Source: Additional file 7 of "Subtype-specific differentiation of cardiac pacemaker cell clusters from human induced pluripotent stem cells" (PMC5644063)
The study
The authors take human induced pluripotent stem cells (hiPSC), reprogrammed from skin fibroblasts, and start cardiac differentiation by co-culture with END-2 (visceral endoderm-like) cells in serum-free medium for 10–12 days. Selected clusters are then cut out and moved to Medium 199 with 10% fetal bovine serum for about 6 more weeks. They ask which type of heart cell this yields.

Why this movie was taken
It documents the behaviour of a cluster from hiPSC line #1 (four reprogramming factors, lentiviral) after the long serum culture, cited for clusters at about 8 weeks in total. It is greyscale transmitted light, apparently without fluorescent markers; one panel with black side bars. The large round dark mass is the cluster; the paper does not identify the flat cells around it. No drug is mentioned. Frame interval, duration and scale are not given; only about 300 of 910 frames are distinct.

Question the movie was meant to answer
What, if anything, does the cluster do over time without added stimulation, where, and with what timing?

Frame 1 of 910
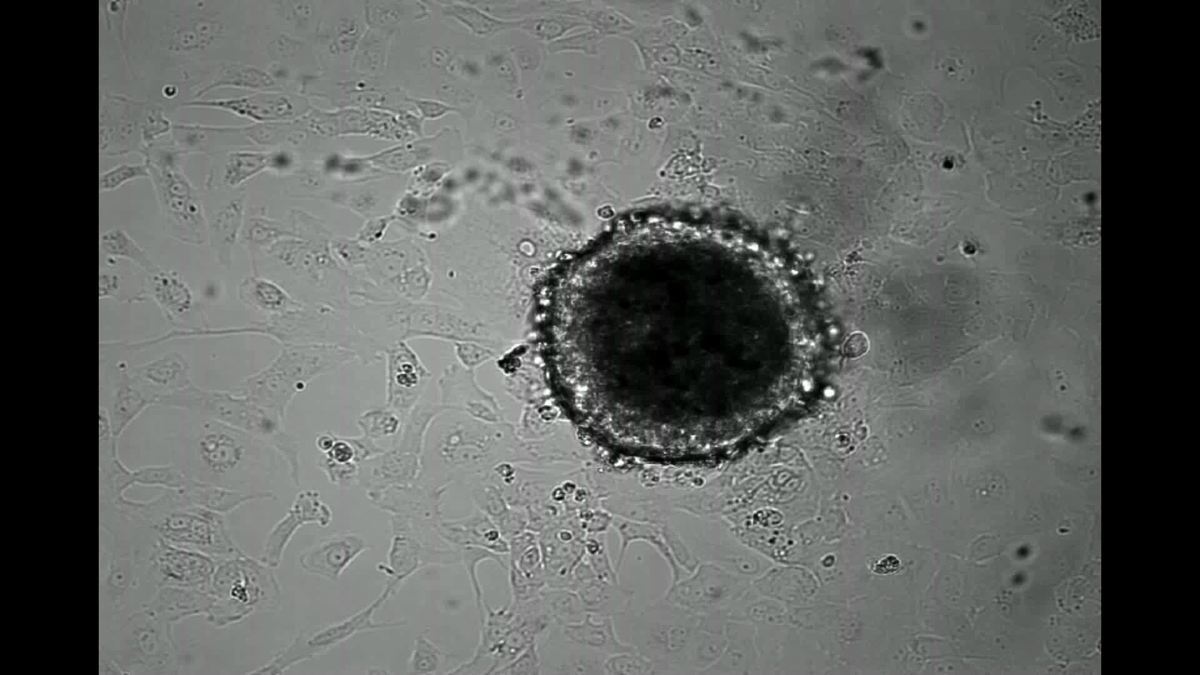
The cluster is a three-dimensional aggregate of hiPSC-derived cells, steered toward the cardiac lineage by END-2 co-culture and then kept for weeks in serum. Its core is thick and dense enough to block the transmitted light, while a thinner rim of rounded, refractile cells still lets some through. Around it, flat polygonal and spindle-shaped cells spread on the dish, some with clear nuclei and nucleoli. They are probably non-muscle cells that grew out of the cluster or were carried over with it, but shape alone cannot identify them. Small rounded bodies among them are probably dying cells or debris.

The movie asks whether this tissue is active without a stimulus. In known cardiac pacemaker cells, HCN current and rhythmic calcium release from the sarcoplasmic reticulum depolarise the membrane until it fires. Gap junctions then pass the action potential to neighbours, and calcium entry and release make the myofilaments shorten. Immature working cardiomyocytes can also fire spontaneously, so beating alone would not settle the cell type.

At this moment the cluster is intact, compact and apparently attached, with flat cells reaching its edge. One still frame cannot show whether it is resting or contracting, so this outline serves as the reference for any later shortening or tugging on its neighbours.

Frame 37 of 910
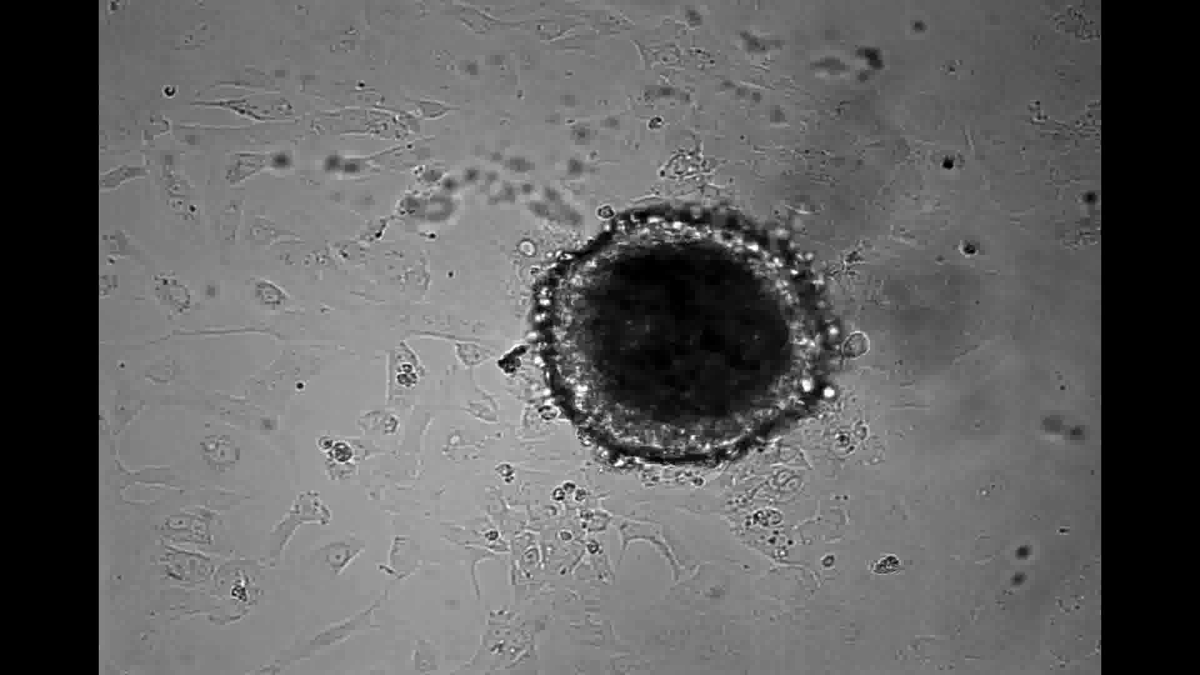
The cluster contracts twice, starting near frames 4 and 25, and relaxes completely after each. The mass jerks and springs back: the side facing away from the small dark fragment stuck to its margin swings inward, toward the fragment, by a little over 1% of the core's width, while the fragment is drawn slightly toward the cluster. The flat cells farther out on the dish stay put, so this is force made inside the tissue, not drift or a focus change.

No stimulus is mentioned, so the beat is probably started by cells within the mass. In cardiac muscle, an action potential lets calcium enter, more is released from the sarcoplasmic reticulum, and the myofilaments shorten. All sides of the cluster move within the same few frames, so the muscle cells are probably electrically coupled. The movie cannot show the electrical trigger itself.

At frame 37 the tissue is at rest again. Two beats about 21 frames apart suggest a rhythm but do not yet establish one.

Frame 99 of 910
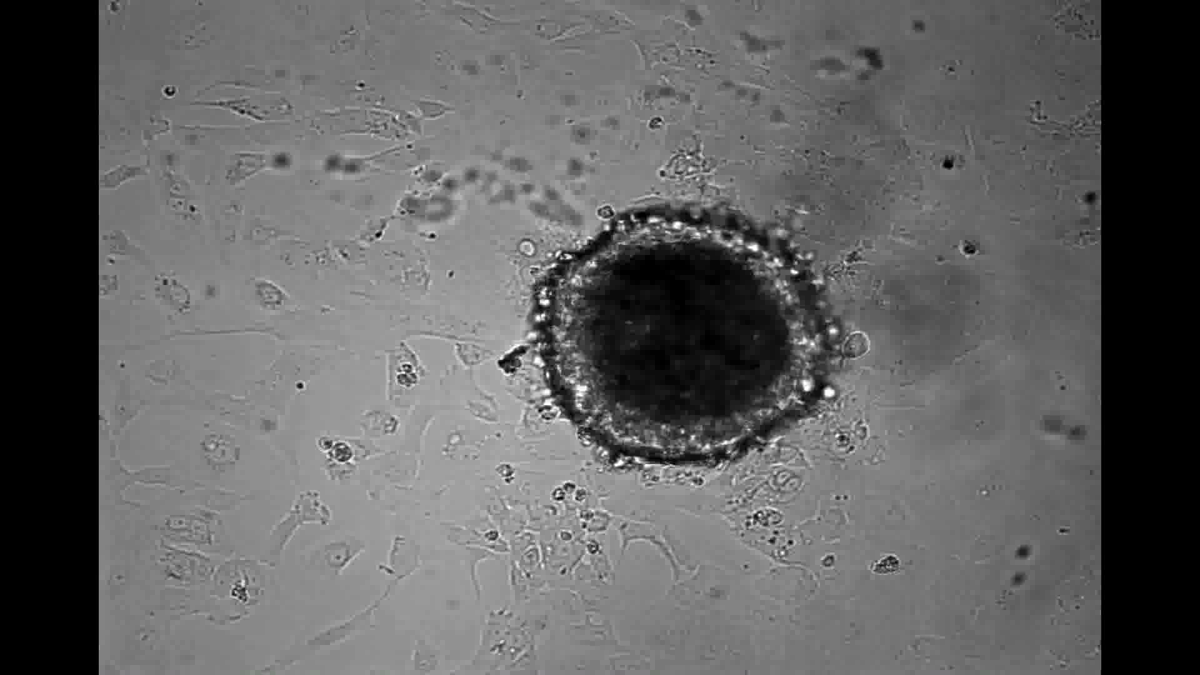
The cluster keeps beating, with contractions starting near frames 46, 70 and 92. Each repeats the same movement: the side away from the dark fragment swings in, the mass recoils, and the tissue lies still until the next. The frame 47 image catches the tissue fully contracted, by frame 58 it has almost recovered, and at frame 99 the last tenth of the recoil after the beat at 92 is still finishing.

With the first two beats this makes five, 21 to 24 frames apart. New images appear only about every third frame, so differences that small cannot be told from a steady beat. This regularity is what automaticity would give: in sinoatrial pacemaker cells the membrane does not rest after repolarising but depolarises slowly until it fires again [PMC8191466]. Something like this probably fills the still phases here, but it moves nothing and transmitted light cannot show it. Immature working cardiomyocytes that fire on their own would look the same, so the rhythm does not identify the cell type.

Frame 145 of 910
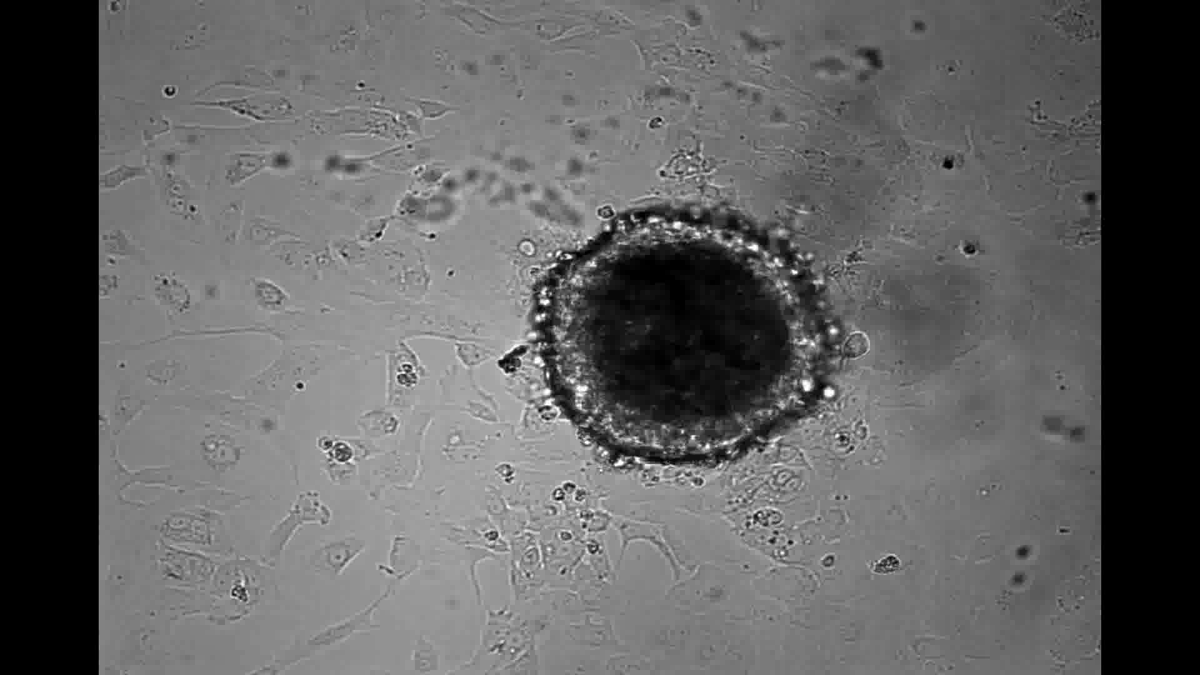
The cluster beats twice more, starting near frames 112 and 136, and is at rest at frame 145. The spacing, 20 and then 24 frames, stays within what the slow image refresh allows around a steady rhythm of about 22 frames.

The contraction moves the cluster as a connected piece. On the side away from the dark fragment, the refractile rim travels inward as far as the edge of the dense core, so the rim is carried along and does not act as a slack cushion. Rounded cells stuck to the cluster's lower margin are tugged toward it and the fragment is pulled in, but cells lying clear of the cluster do not move. The force therefore passes through cell contacts and matrix to whatever is attached, and fades within a short distance on the dish. Coupled muscle cells inside or just beneath the rim probably produce it; the opaque core hides where.

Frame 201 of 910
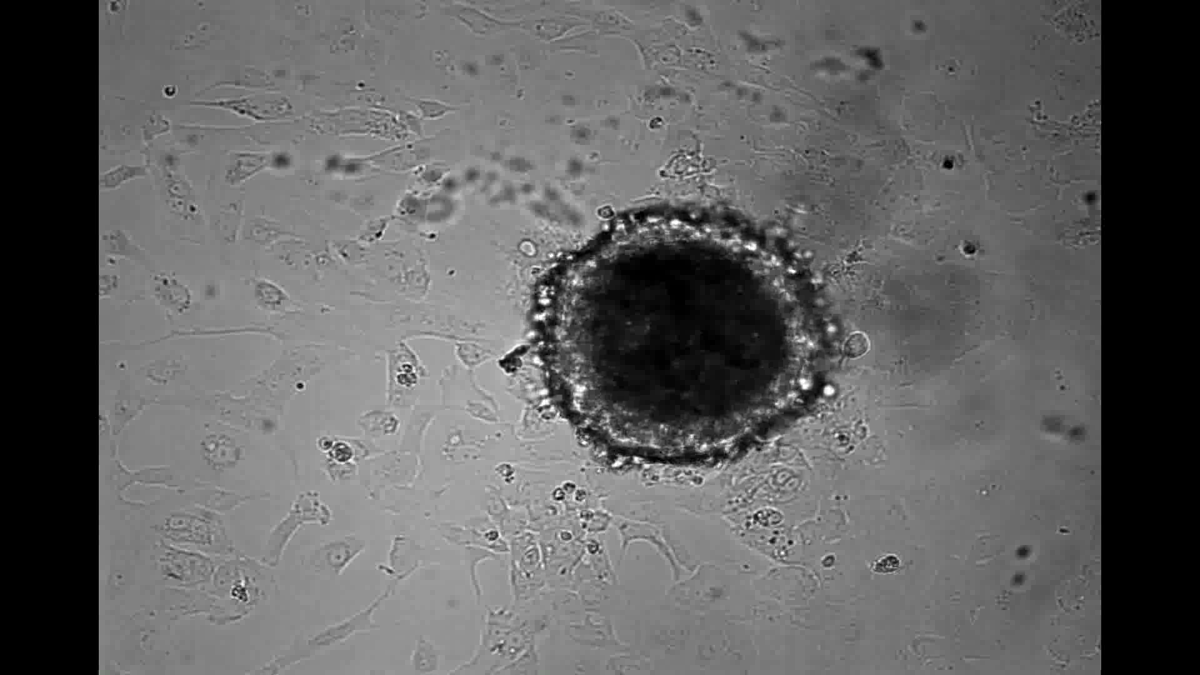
The cluster contracts three times, starting near frames 154, 178 and 198, and the interval ends with the tissue contracted at frame 201. The beat at 198 is no stronger than those before it. As before, the side away from the dark fragment swings inward together with its rim, and the far flat cells hold position. Ten beats have now come on average 21.6 frames apart.

The movement is lopsided. The core's far edge moves in, but its edge on the fragment side is pushed slightly outward in the same direction, so the core shifts more than it narrows. Pure shortening toward the centre would bring both edges in. The cluster is probably held more firmly on one side, or its muscle lies unevenly inside it; a small tilt of the mass could add to this.

Repeated, similar beats without a mentioned stimulus fit spontaneous firing that spreads to the whole muscle mass each time. They do not show which cells start it.

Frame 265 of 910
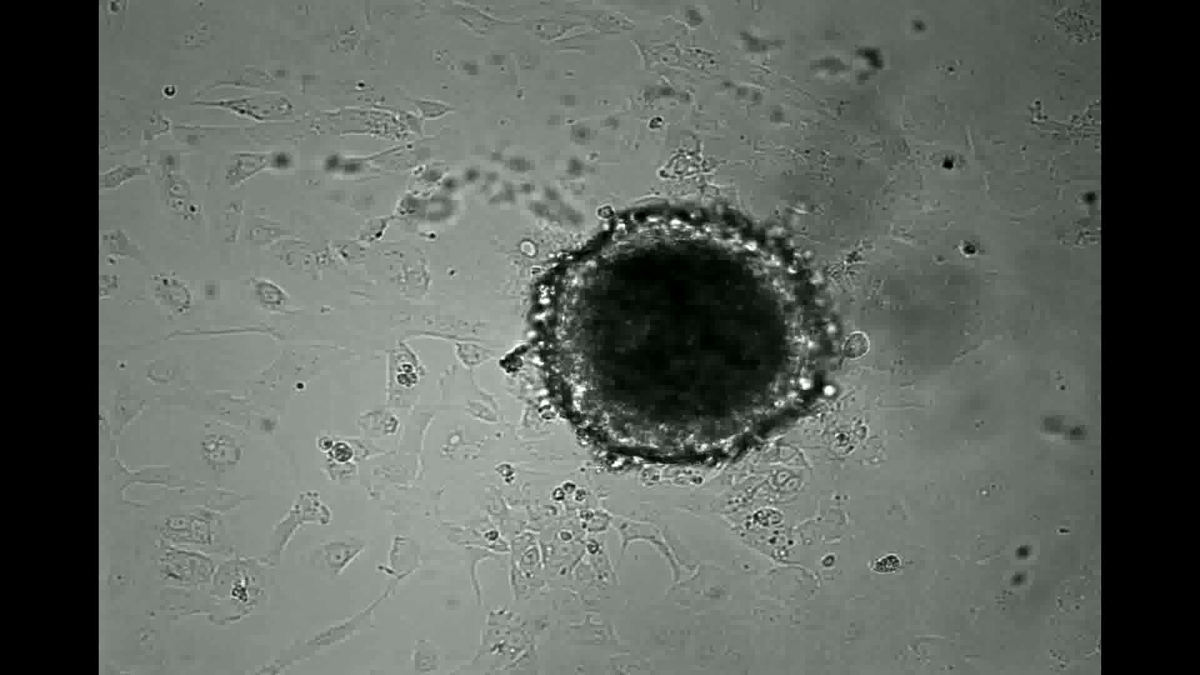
The cluster recovers from the beat caught at frame 201 and contracts three more times, starting near frames 220, 240 and 264. Frame 222 and frame 265 both show it contracted; at frame 212 it is relaxed between beats.

The beat has a fast and a slow half. The tissue reaches full displacement within about one new image, then loses half of it by 6 to 8 frames after the start and the rest by about 12. In cardiac muscle, shortening starts quickly once calcium is released, while relaxation waits for calcium to be pumped back into the sarcoplasmic reticulum and extruded by sodium-calcium exchange, so this asymmetry fits a muscle twitch. Elastic recoil of matrix and attached rim probably helps.

The tissue then rests for about 10 frames before the next beat. Thirteen beats at a mean spacing of 21.7 frames make this a steady rhythm, and no beat has been skipped.

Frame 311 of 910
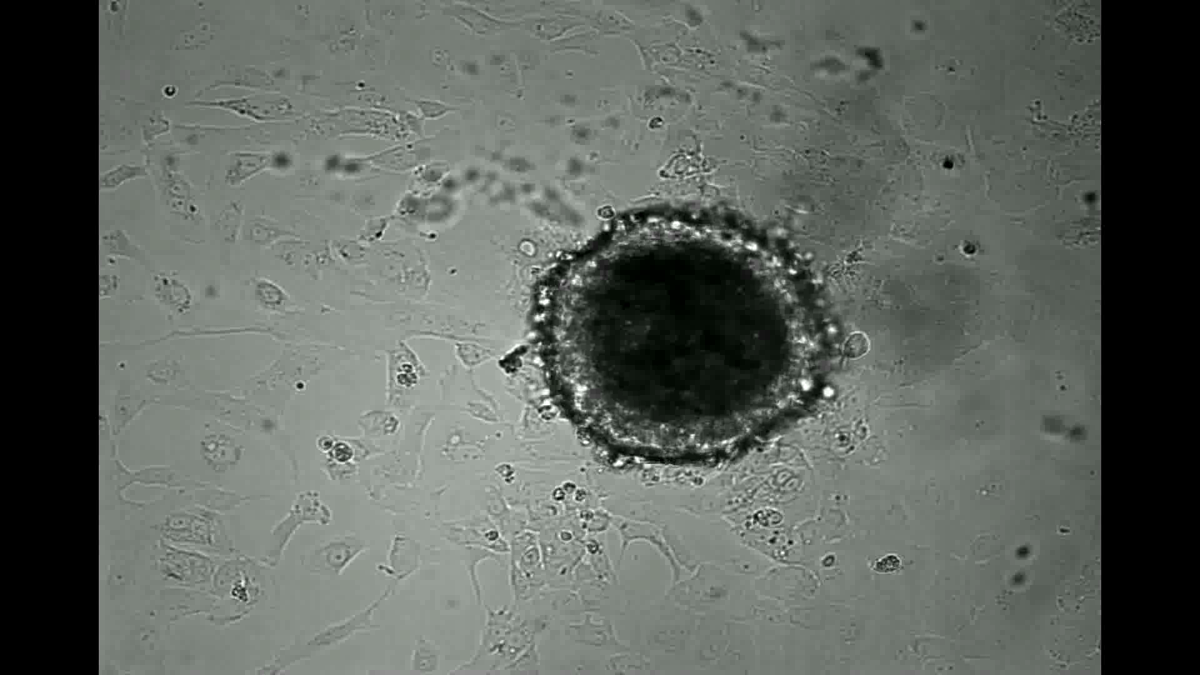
The cluster relaxes from the beat begun at 264 and contracts twice more, starting near frames 286 and 306. Frame 288 shows it contracted, frame 303 fully relaxed, and at frame 311 it is still partway through recovery.

Every beat has about the same size and moves the same sides in the same direction. A few look weaker, as near 307, but a new image appears only about every third frame and can miss the peak. Uniform beats suggest that the same mass of muscle is recruited each time, as expected when gap junctions carry one action potential through all the coupled cells; uncoupled groups firing on their own would give beats of mixed size and place. This is an inference from movement, since no voltage or calcium signal is recorded.

Fifteen beats have now come at about 21.6 frames each, without visible slowing or fatigue.

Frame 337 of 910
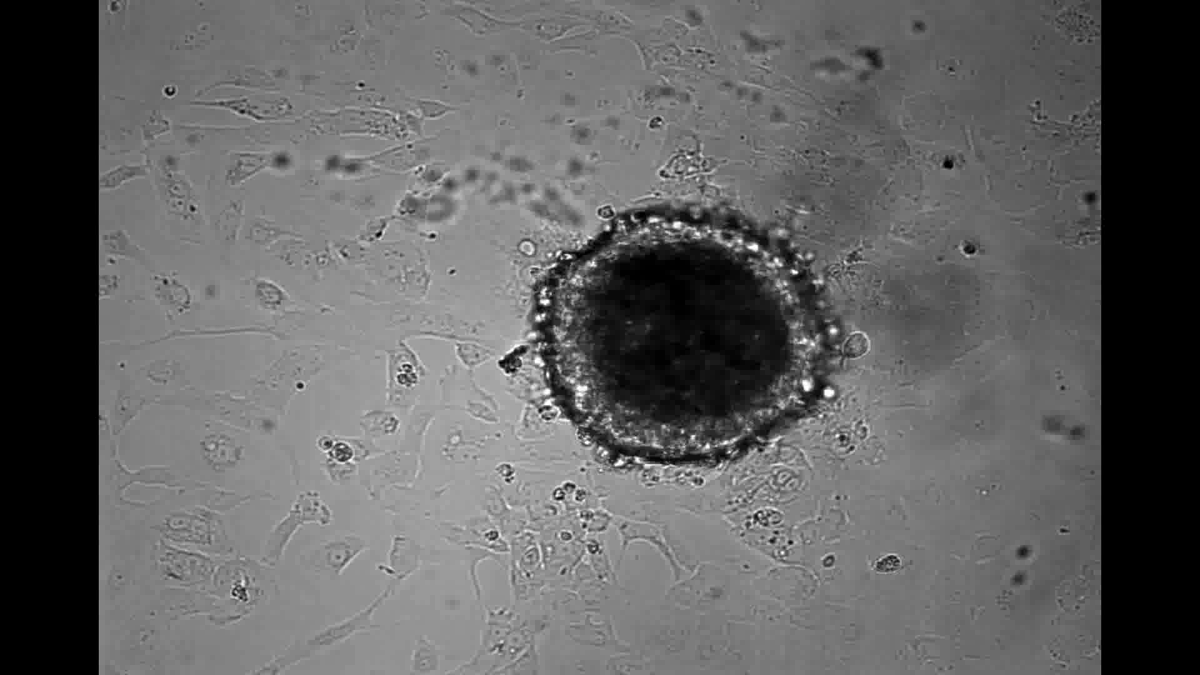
The cluster beats once here, starting near frame 330, and by frame 337 most of the recoil is over. The interval from the previous beat is 24 frames, within what the slow image refresh allows around the usual 22. The side away from the dark fragment again leads the inward swing, its rim moving with it.

Before this beat the tissue finishes relaxing from the one begun at 306 and lies still. If pacemaker-type cells drive the rhythm, this still phase is when their membrane would drift toward threshold. Nothing in the cluster moves gradually ahead of the contraction: it starts abruptly from the resting shape, as an all-or-none action potential would make it do. The result adds one on-time beat and no sign of pausing.

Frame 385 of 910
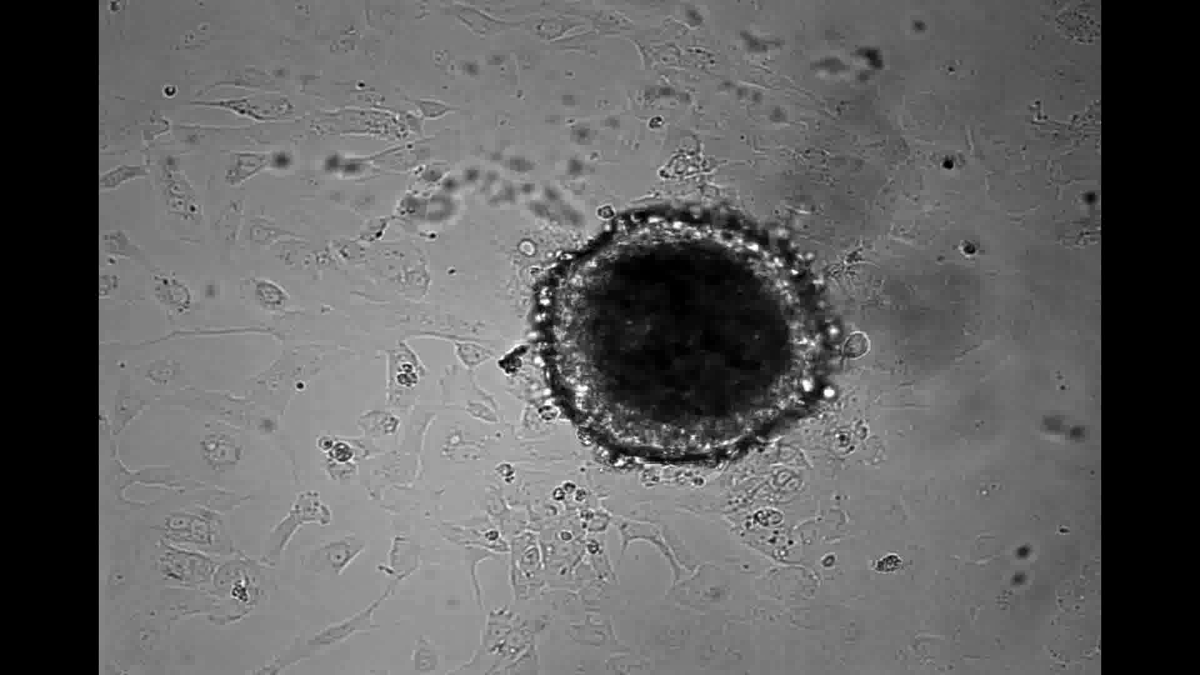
The cluster contracts twice, starting near frames 348 and 372, and is relaxed at frame 385. Frames 353 and 377 both catch it contracted, with the side away from the dark fragment swung in; frame 361 shows it almost recovered. Both beats are as large as the earlier ones.

Eighteen beats have now followed one another every 21.6 frames on average. The short and long spacings (18, then 24) tend to cancel, as they would if a steady clock were read only every third frame. The cluster thus behaves like tissue with one dominant site of spontaneous firing that captures all the coupled muscle. In known cardiac tissue the fastest site sets the pace because it excites slower ones before they reach threshold. Where that site lies cannot be seen, because all parts start moving within the same image. A rhythm of this kind is also known from hiPSC-derived cardiomyocytes that lack enough inward rectifier current to hold a stable resting potential [PMC6990378].

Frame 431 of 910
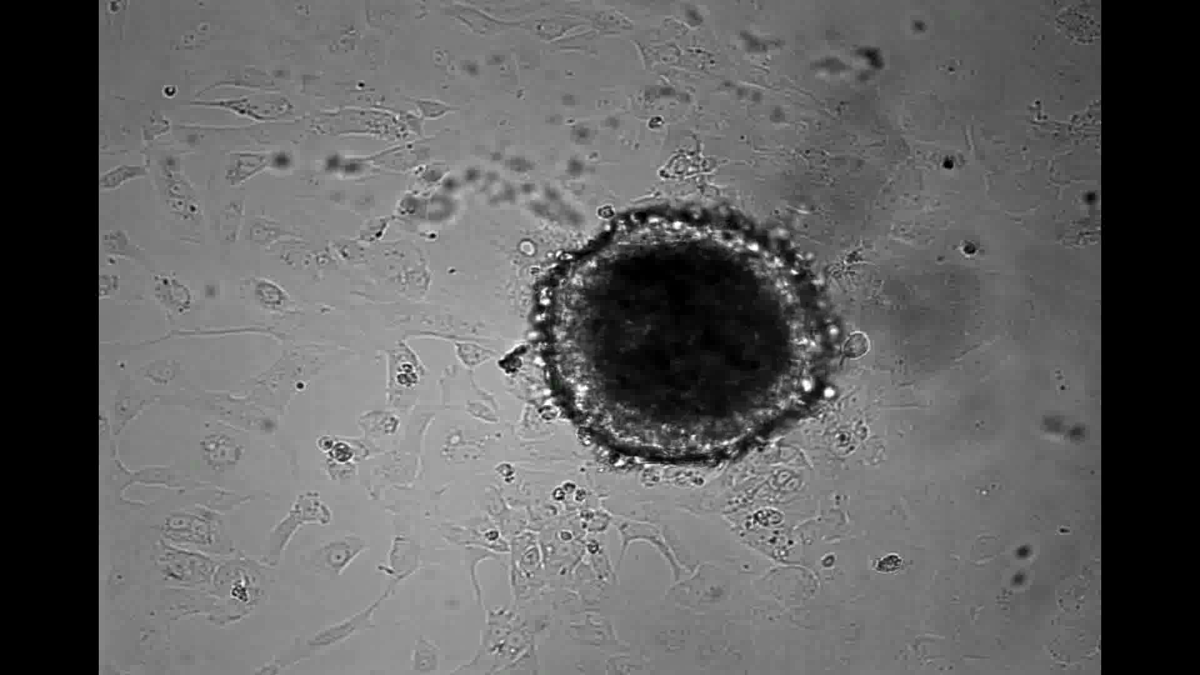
The cluster beats twice, starting near frames 392 and 418, and is at rest at frame 431. The pattern is unchanged: a quick swing of the side away from the dark fragment, a slower recoil, and stillness. The beat at 418 comes about 26 frames after the one before, the longest gap so far, but the rounding caused by the image refresh could add several frames, so this is not clear evidence of a pause.

Between beats the dense core returns to the same width as at the start, so the tissue recoils fully and is not slowly compacting. For cardiac muscle that means cross-bridges release completely each time, with no build-up of resting tension that shows as a shape change. Twenty beats at about 21.7 frames each make steady spontaneous activity the best description of this cluster.

